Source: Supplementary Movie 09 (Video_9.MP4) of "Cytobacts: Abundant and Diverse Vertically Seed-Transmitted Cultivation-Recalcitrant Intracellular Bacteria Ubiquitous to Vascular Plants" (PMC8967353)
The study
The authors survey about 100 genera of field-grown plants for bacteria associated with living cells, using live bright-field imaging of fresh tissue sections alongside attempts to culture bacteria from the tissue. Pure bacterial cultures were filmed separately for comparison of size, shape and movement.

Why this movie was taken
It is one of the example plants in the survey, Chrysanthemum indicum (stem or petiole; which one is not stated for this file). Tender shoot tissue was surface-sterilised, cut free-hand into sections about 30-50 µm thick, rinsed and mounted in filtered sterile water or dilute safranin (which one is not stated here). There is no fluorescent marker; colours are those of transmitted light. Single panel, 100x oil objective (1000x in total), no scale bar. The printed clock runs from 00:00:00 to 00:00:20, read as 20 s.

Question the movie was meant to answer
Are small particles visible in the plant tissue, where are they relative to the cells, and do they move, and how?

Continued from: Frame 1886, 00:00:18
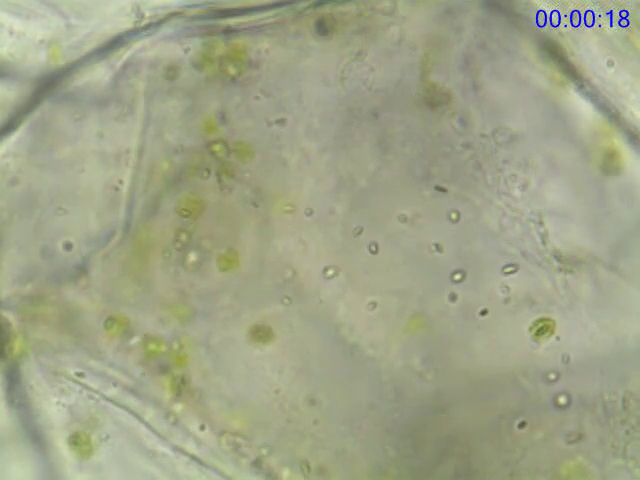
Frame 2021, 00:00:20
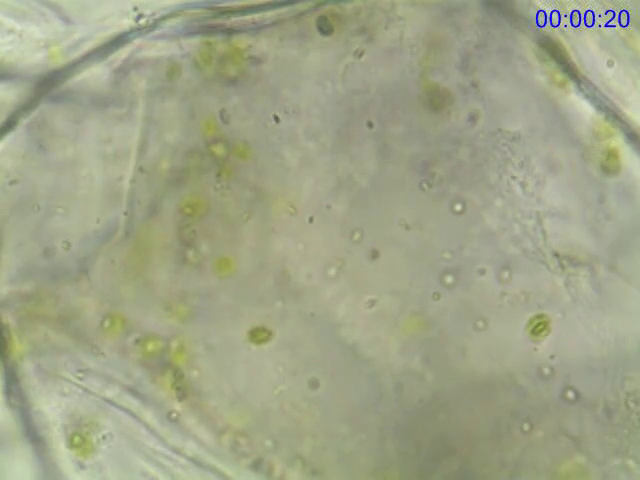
The loose bodies keep wandering to the end, mostly as diffusing particles do. The lower-right pair separates, one body edging leftward and the other rightward, each by about 1-1.5 µm if chloroplasts are 5 µm across. That corrects my suggestion that they were linked or sharing a current. Near the granular tract, other bodies shift 2-3 µm in different directions. The oblong that had just travelled 4-5 µm now stays within about 1 µm, so its move was not a lasting swim. Another small body, left of the tract, moves about 5.5 µm toward the upper left in little more than a second, with few reversals. That is farther than its neighbours' diffusion would usually carry it, so weak swimming or a local current stays possible.

A bright oblong beside the tract swings more upright, then becomes a pale ring within about 1 µm. A rod or lens turning end-on could do this, but focus contributes.

The lower-central chloroplast sharpens in place to show refractile inclusions, probably starch, which keeps released grains plausible. The dark body beyond the overlapping wall resolves into a small oval, moving nearly 2 µm and back, so it is loose or weakly confined.

Overall, the section contains both fixed and freely suspended particles, without visible streaming. Bacteria remain possible, but shape and motion alone cannot separate them from plastid contents or debris, nor place every particle inside a living cell.

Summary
The section shows parenchyma of a tender shoot, with one large cell whose broad middle appears filled with watery fluid, either vacuolar sap or fluid released by cutting. From 00:00 to 00:03, small refractile bodies jiggled and some oblong ones turned, while clustered chloroplasts held their places. From about 00:04 to 00:11, focus travelled to another depth and back, where loose bodies were sparse and granules on the walls stayed fixed. By 00:13 the first layer was in focus again. From about 00:14 to 00:17 focus passed beyond it, to a layer with beaded threads and thin-rimmed circles, then returned; rod- and lens-like bodies turned and wandered until 00:20. The granular tract kept its general course throughout, without visible streaming, so it is probably collapsed or inactive cytoplasm.

The traceable loose bodies spread in proportion to time, by roughly 1-2 µm² in a second (if chloroplasts are 5 µm across), with almost no common direction. That is diffusion, at about the rate expected for micrometre-sized particles in watery fluid. One exception is the lower-central chloroplast, which ended roughly 8 µm nearer the upper wall. Neither viability nor an intact membrane was shown.

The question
The movie answers it partly. Small particles are clearly visible, and many move: compare their arrangements beside the granular tract at 00:00, 00:13 and 00:20. Loose bodies lie over the large cell's broad middle, while fixed ones line walls and junctions (00:06, 00:10). Most motion is jiggling, short wandering and turning in place, without streaming. Two small bodies moved about 5 µm in roughly a second, one downward at 00:18 and one toward the upper left at 00:19-00:20, so weak swimming or a local current remains possible. Lack of swimming does not exclude bacteria: in another movie of the paper, rods in clear fluid, probably a pure culture, also jiggle and tumble without clear swimming runs. Overlapping layers and changing focus leave it unclear which particles are inside an intact cell. Bacterial identity is not answered, since starch, organelles and debris also fit.

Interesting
1. The loose ovals resemble inclusions in the lower-right chloroplast (00:13, 00:20), and the best-resolved one rolls like a lens. In Arabidopsis leaves, chloroplast starch grains are lens-shaped [PMC8626487], so some loose bodies may be starch released from damaged plastids. Confidence: moderate for starch inside the chloroplast, low for the loose bodies. In banana, similar jiggling particles were identified as bacteria only with vital and DNA stains [PMC4038436]. Iodine, polarised light, and a DNA stain or bacterial 16S FISH on the same particles would separate starch from bacteria.

2. The lower-central chloroplast moves about 6.5 µm toward the upper wall by 00:13, pauses or slips back slightly until about 00:16, then advances again, while walls and clustered chloroplasts stay put. A free 5 µm body in water would be expected to diffuse about 3 µm in 20 s. Other loose bodies show no matching average drift, so flow through the whole middle is unlikely; a local current or residual actin-based transport could explain it. Confidence: moderate for directed motion, low for cause. Fixed-focus tracking with and without latrunculin, plus a viability dye, would test this.

3. Loose bodies are abundant at one depth (00:00, 00:13, 00:20) and sparse at another (00:06, 00:10). They may settle, float or be confined near one cell face. Confidence: low to moderate. Calibrated z-stacks before and after inverting the slide would distinguish gravity from confinement.

